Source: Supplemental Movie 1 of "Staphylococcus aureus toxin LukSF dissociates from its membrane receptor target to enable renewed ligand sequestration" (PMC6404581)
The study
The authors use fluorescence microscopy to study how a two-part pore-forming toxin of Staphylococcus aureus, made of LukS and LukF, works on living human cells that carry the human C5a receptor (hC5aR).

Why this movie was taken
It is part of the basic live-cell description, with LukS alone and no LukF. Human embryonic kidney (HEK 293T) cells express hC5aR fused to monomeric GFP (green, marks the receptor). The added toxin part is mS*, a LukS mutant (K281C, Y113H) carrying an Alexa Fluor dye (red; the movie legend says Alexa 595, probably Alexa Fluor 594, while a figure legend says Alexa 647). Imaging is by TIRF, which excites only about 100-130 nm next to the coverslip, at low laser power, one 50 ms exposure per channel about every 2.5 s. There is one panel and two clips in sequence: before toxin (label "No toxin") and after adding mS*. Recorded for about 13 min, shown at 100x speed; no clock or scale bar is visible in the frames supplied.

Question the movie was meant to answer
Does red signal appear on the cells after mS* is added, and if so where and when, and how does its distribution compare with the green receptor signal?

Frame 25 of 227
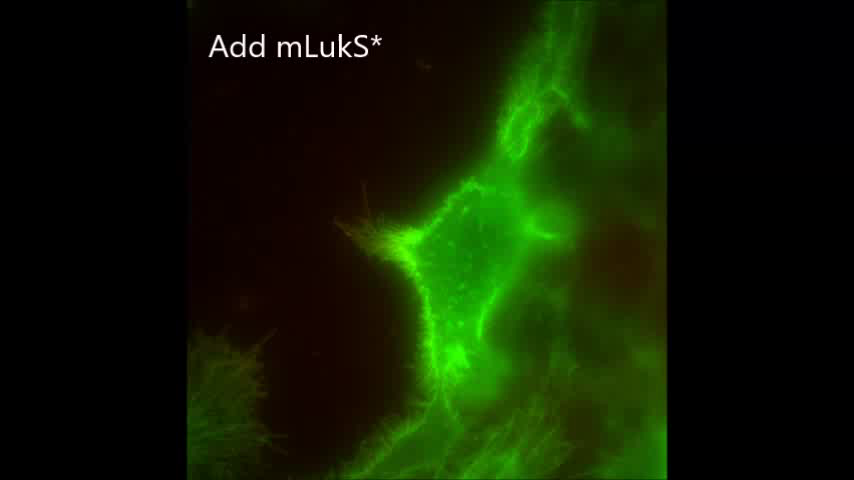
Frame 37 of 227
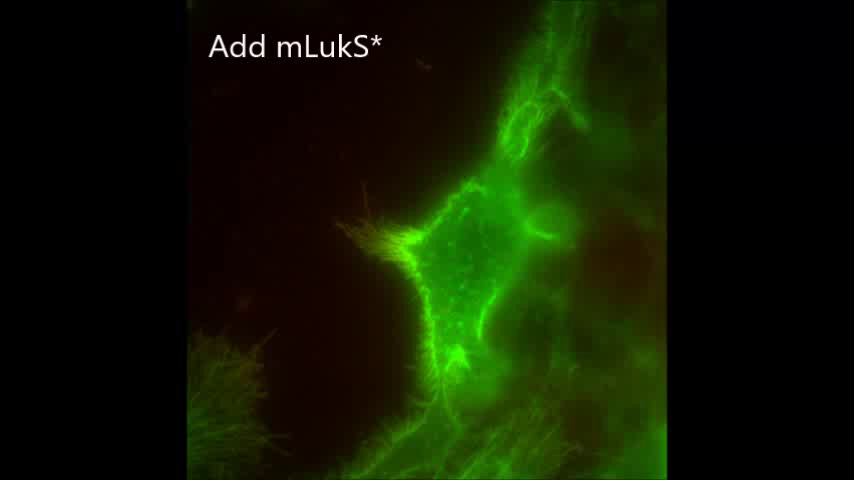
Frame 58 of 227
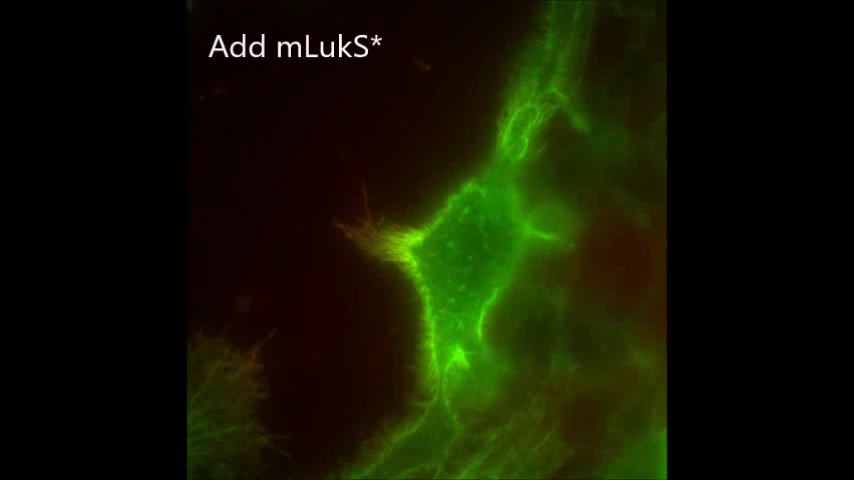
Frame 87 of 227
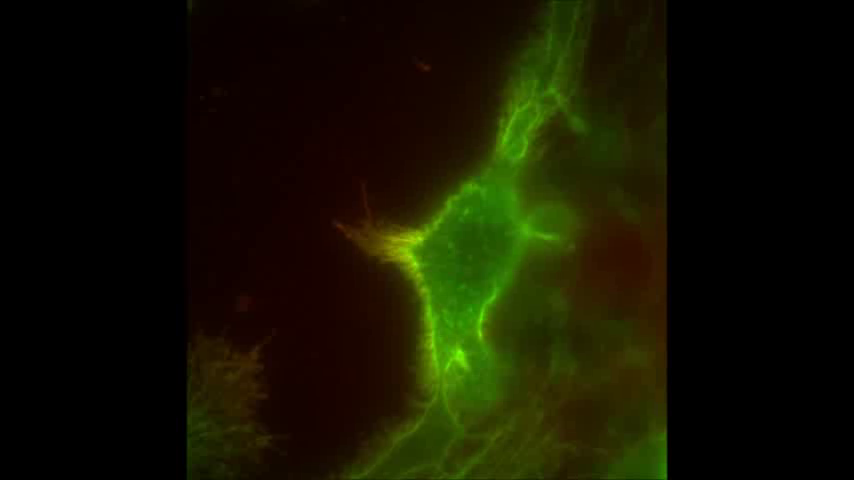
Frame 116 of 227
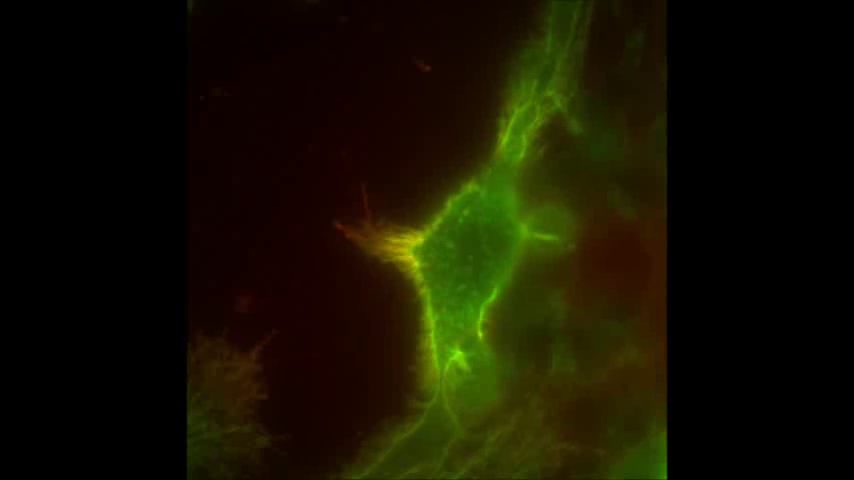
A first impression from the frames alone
Toxin and receptor signals part company along the corner protrusions. In the frames, the thin outer fibres look almost purely toxin by about frame 58. The toxin-dominated zone then spreads toward the bases, which turn from receptor-rich to mixed to toxin-rich. If mS* only reports hC5aR-mGFP, the ratio should level out as sites fill, and a tip-to-base gradient is not explained. Inference: possible causes are better bath access, a curvature or lipid preference, receptor-independent sticking to retraction fibres, binding to receptor whose GFP is dark or cleaved, or faster GFP loss in thin membrane that is poorly resupplied by diffusion. The same protrusions are reported to swell after LukF, so they may be where toxin loading matters most.

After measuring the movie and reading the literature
Toxin-rich fibre tips: real gradient, unclear cause
In one fibre bundle of one cell the outer ends show more toxin per receptor signal than the bases from the first frames after toxin is added, but most other protrusions in the same movie do not show it early on, and part of it simply follows how dim the receptor signal is.

No receptor-free cell, membrane dye, non-binding labelled protein or raw data was available, so the cause of the orange fibre tips cannot be settled here.

The pattern itself is real in one bundle of one cell. After local haze subtraction, net red per green in the first post-toxin frames was 0.85 at the tip and 0.26 at the base, stable over six ways of drawing the strip and background and not due to colour misregistration. It is not a general property of protrusions: an early excess of this kind appears in 1 of 7 protrusion sets in the movie, and a late one of at least 1.25-fold in 3 of 7. The only other cell with both colours, in Movie 3, shows none. Movie 2 shows it but is the same cell.

Two parts of the reported story fail. The fibres are not purely toxin: the upright fibre had receptor before toxin and kept measurable green throughout, and Fig. 2A shows receptor in the outer fibre. And the gradient was there from the start rather than developing. How it then changes depends on the measure. With the strip method it shrinks from 3.3-fold to 1.6-fold, but about half of that fall is greater green loss at the base; with green held at its starting value it ends at 2.3-fold and is flat after about frame 150, and in fine structure it does not shrink at all.

Faster bleaching at the tips is excluded, because the tip keeps 63% of its green and the base 47%.

The strongest clue is that, early on, toxin per receptor follows receptor brightness over the whole field, and that this dependence weakens with time. At matched brightness the bundle shows no consistent early excess. That suits a simple picture: sparse, exposed membrane fills sooner and dense or shielded membrane later, as the authors found for edge against centre and explained by access. Display scaling, haze and receptor that toxin cannot reach could produce part of the same pattern. Against the filling picture, red is still rising at the tip, by 14% over the last 77 frames, against 7% at the base.

One small residue remains: late in the movie the bundle is 1.3-1.4-fold redder than other membrane of equal green in four of four brightness bins, with three to six tiles each. Curvature could do this, since another GPCR is enriched on filopodia, but that paper concerns receptor density. I score it low: a finer-grained, single-bundle case next to an access effect already in the paper.

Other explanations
1. Display curve, haze, depth or out-of-reach green (intracellular or ventral receptor) at the base: about 35%. For: ratio follows brightness across the field; the left cell's flat body is as high as its fringe at the start (0.86, 0.92). Against: a fixed display curve should not let the brightness dependence change so much with time; local subtraction leaves the gradient.
2. Receptor-independent sticking, or curvature or lipid preference: about 10%. For: a late 1.3-1.4-fold bundle excess at matched green in 4 of 4 bins. Against: early excess in 1 of 7 sets; none in Movie 3; receptor is in the fibre before toxin. The matched-green test puts base and tip together, so it does not point to tips.
3. Faster GFP loss at the tip: about 2%; measured loss is smaller at the tip and the gradient exists at once.
4. Dark or cleaved GFP: about 3%, not testable here.
5. Misregistration: excluded as main cause.

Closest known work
Nearest: PMC6404581 (source; opened, passages and figures): same cell, edge before centre, attributed to access; it does not measure along fibres. What is left as new is only a tip-to-base ratio in one bundle. PMC9719557 (opened, passages): a GPCR, D2R, is enriched on filopodia against a membrane marker; about receptor density, not toxin per receptor. PMC5308273 (opened, passages): PVL and C5aR are internalised in neutrophils; the passages read do not address protrusions. PMC3082237 (abstract only, not opened): a model of receptor clustering and ligand binding. Searches 23-29 and 36 gave no paper on LukS loading along protrusions; the search matches titles and abstracts only.

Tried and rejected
My own first reading, that the two signals clearly converge because tips fill first, was weakened: fine structure does not narrow, the bleach-free fold is flat after about frame 150, and the tip is still gaining red. Tip-specific bleaching: rejected. Haze alone: six strip/background choices keep the gradient. Channel shift: a whole-envelope estimate gave 2 px, but fine detail gave at most 0.34 px in the bundle. Exponential fits: one middle segment gave no usable plateau (tau 926 frames), so time constants are not used. Movie 2 absolute levels are not compared with Movie 1 (extra grey channel and new scaling).

